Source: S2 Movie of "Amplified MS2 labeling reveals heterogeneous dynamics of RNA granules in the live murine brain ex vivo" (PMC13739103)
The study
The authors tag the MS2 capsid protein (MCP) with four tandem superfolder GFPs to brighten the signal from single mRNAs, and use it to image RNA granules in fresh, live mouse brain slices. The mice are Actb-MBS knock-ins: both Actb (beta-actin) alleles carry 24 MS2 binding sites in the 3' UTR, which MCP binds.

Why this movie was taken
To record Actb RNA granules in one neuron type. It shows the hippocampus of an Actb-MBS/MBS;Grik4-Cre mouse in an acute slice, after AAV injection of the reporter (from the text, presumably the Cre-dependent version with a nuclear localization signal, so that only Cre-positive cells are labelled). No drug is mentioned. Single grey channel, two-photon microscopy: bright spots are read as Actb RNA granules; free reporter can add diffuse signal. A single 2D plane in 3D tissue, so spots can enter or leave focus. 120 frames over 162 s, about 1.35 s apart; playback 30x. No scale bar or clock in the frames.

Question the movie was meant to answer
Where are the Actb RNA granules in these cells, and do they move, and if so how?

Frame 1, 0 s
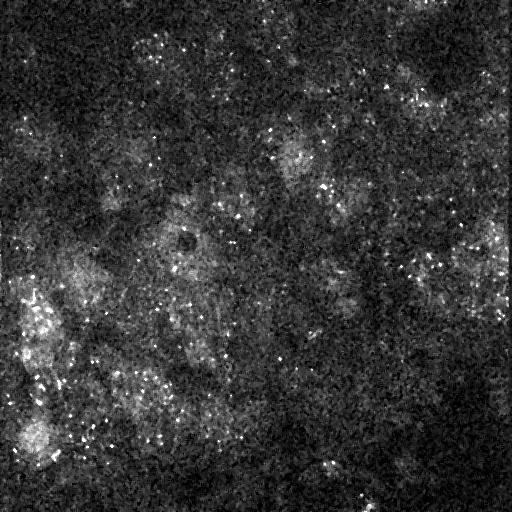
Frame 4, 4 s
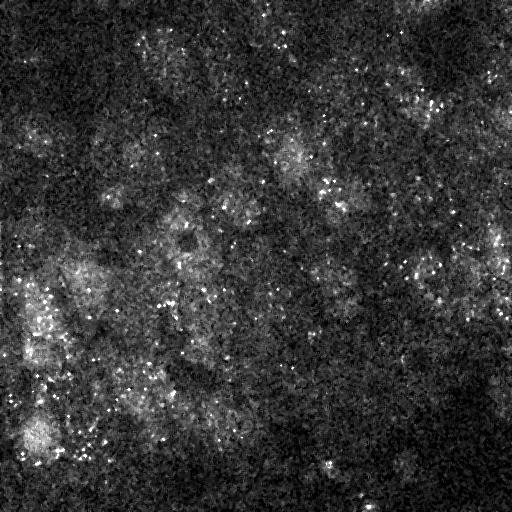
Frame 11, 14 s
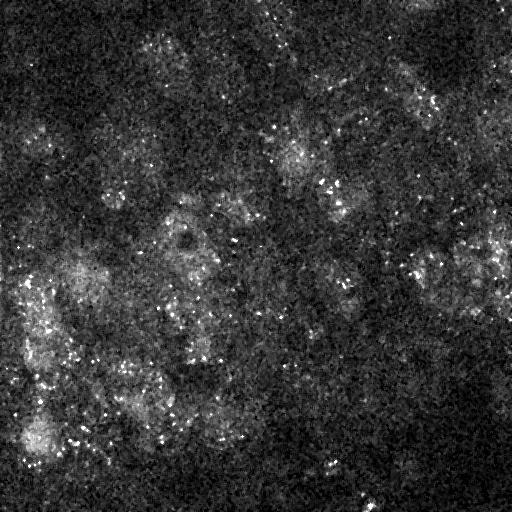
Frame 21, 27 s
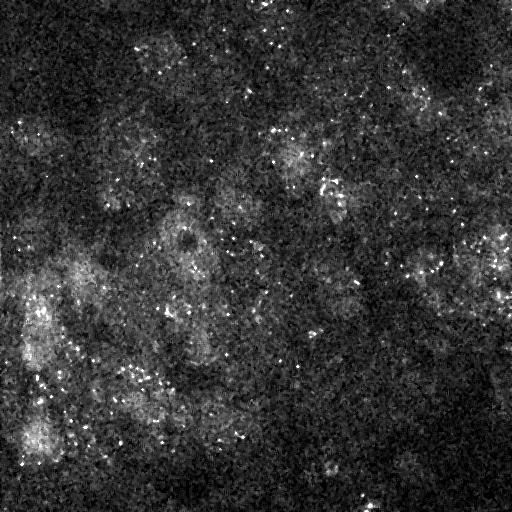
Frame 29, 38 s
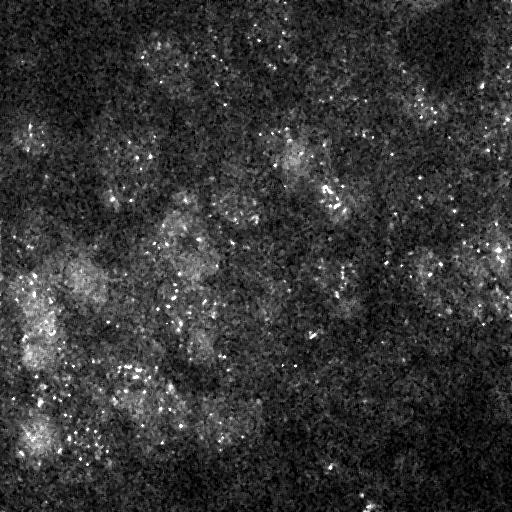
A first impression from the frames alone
Actb granule mobility depends on compartment: most neuropil granules stay in place while somatic granules reshuffle at nearly every sample. Seen: nine to fifteen neuropil granules hold position in each interval and five or six last nearly the whole movie, while spots in the elongated soma mostly cannot be matched between samples. Earlier notes put same-place recovery one sample later at about 70 percent against about a quarter. Known: in cultured hippocampal neurons most dendritic Actb granules are stationary over a minute. Inference: docking or confinement in thin processes in intact tissue, with hindered diffusion in the roomier soma. Somatic crowding lowers matching, and some fixed spots could be autofluorescent lysosomes.

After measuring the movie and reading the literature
Moving RNA spots thin out faster outside somata
In two movies of live mouse brain slices, beta-actin RNA spots in dim tissue between cell bodies stay in place more often than those inside, because moving spots become scarce there faster than fixed spots do; whether the fixed spots are RNA is untested.

Three tests that the claim needs could not be run: a slice without MS2 sites, a cell fill, and a view of the paper's figures (refused). What the fixed spots are, and in which processes they lie, is therefore untested.

The observation itself holds for the regions named. With brightness matched, a spot in two of two neuropil boxes is found again one frame later in 63 and 69 percent of cases, in three of three soma boxes in 19-28 percent, and no time block overlaps. Static spots inserted into the crowded left soma would be recovered at 70-90 percent when bright, though dim ones only half the time anywhere. Crowding is thus not the cause.

The neuropil region had, however, been noticed because of its fixed spots. Sorting the whole field by background brightness gives a weaker gradient: recovery rises from 26 to 43 percent from bright to dark tissue. Fixed sites do not keep a constant density, as I first wrote. From the brightest to the 36-45 background bin they fall 3-fold (11.5 to 3.9 per 10,000 pixels; 138 sites in all) while non-fixed detections fall 10-fold; in the darkest tissue both nearly vanish. The contrast in mobility is thus mainly a change of mixture. Fixed sites are present in five of five soma boxes, so the soma is not a place where every granule reshuffles.

Nor are fixed spots all rigid. Of 28 long-lived sites, 15 stay within twice the jitter of a simulated static spot and 13 move more, with similar shares on dim and bright background. A rigid attachment is supported for about half; confinement may fit others. Of 59 sites that appear or fade, 58 do so over more than five frames, in both directions, which I infer to be axial drift; docking is not shown.

S1 repeats the gradient (25 to about 70 percent, 23 fixed sites), with one ring-shaped cell as an exception. In S3 the glial soma is itself fixed, as the paper reports.

The paper's text gives a mobile pool confined mainly to somata, few immobile granules and a 21 percent slow fraction without the split by compartment. The nearest paper opened, PMC10946522, finds 82-88 percent of dendritic Actb trajectories without a run in culture. What remains is a slice measurement of a known behaviour. Autofluorescence stays open: the fixed neuropil spots are bright where the paper calls dendritic ones dim, while its wild-type control speaks for RNA.

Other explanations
1) Docking or confinement specific to thin processes plus hindered diffusion in somata (first reader). For: fixed spots dominate in dim tissue; 13 of 28 long-lived sites do wander above their floor, which confinement allows. Against: fixed sites in 5 of 5 soma boxes, and the fraction near the floor is the same on dim and bright background (7 of 13, 8 of 15). Tests needed: cell fill and faster imaging; not possible here. 0.2 as main cause.
2) Autofluorescent lysosomes or lipofuscin. For: about half of long-lived sites show no motion; neuropil spots are as bright or brighter than somatic (49.5 vs 32.8) although the paper calls dendritic particles dimmer; single channel. Against: the paper reports no bright spots in wild type, and fixed sites are rare (5 in 8.8e4 px) in the darkest tissue, though that tissue also holds few cells. Tests needed: wild-type Grik4-Cre movie or second emission band; neither exists among the files. 0.25.
3) RNA or reporter aggregates; risk named by the authors. 0.15.
4) Crowding or detection artefact. Static-spot injection, matched amplitude and nulls reject it for the named boxes. Dim spots (amplitude 60) are recovered only half the time anywhere. 0.05.
5) Glia or other cells; Cre restriction makes it less likely in the main movie, but S1 labels all types. 0.05 (main).
Rivals 2, 3 and 5 concern identity and can coexist with the mixture account.

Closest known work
Nearest: PMC10946522 (opened, passages): in cultured hippocampal proximal dendrites 82 percent (stimulated) and 88 percent (unstimulated) of Actb trajectories show no run over a minute; distal ones mostly stationary, data not shown. Same: Actb outside the soma mostly at rest. Differs: culture, no soma comparison in the passages read. PMC13739103 (source, opened): mobile somatic pool and immobile minority, not split. PMC5783941 (opened, passages): run and rest of dendritic Actb, culture. PMC9804286 (opened, passages): confined axonal Actb at actin patches, culture. PMC9271212 (Arc, live mice) and PMC8020670 (molecular beacons): search openings only. My searches did not return the original Actb-MBS mouse papers, so their slice data are unchecked. Left as new: a measured gradient of fixed against moving spots in acute slice, two movies.

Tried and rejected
Rejected as causes: lateral drift, duplicate frames, saturation (0.0014); crowding and brightness in the named boxes. Withdrawn: equal density of fixed sites in and out of somata (a check shows a 3- to 20-fold fall; S1 mask 10-fold). Withdrawn: rigid anchoring of neuropil spots in general (7 of 13 dim-background sites near their floor; median lag-1 MSD over 28 sites 0.76 vs 0.23 px2 for one bright simulated spot). Part of the excess jitter can come from neighbours, but among isolated sites it is still only 10 of 18. Docking events: 1 of 59 changing sites is faster than 5 frames, and it sits beside the compact group; (455,261) looks abrupt by eye. Not testable: autofluorescence, nuclei versus somata (some bright ovals may be nuclei with the NLS reporter), wild-type control.

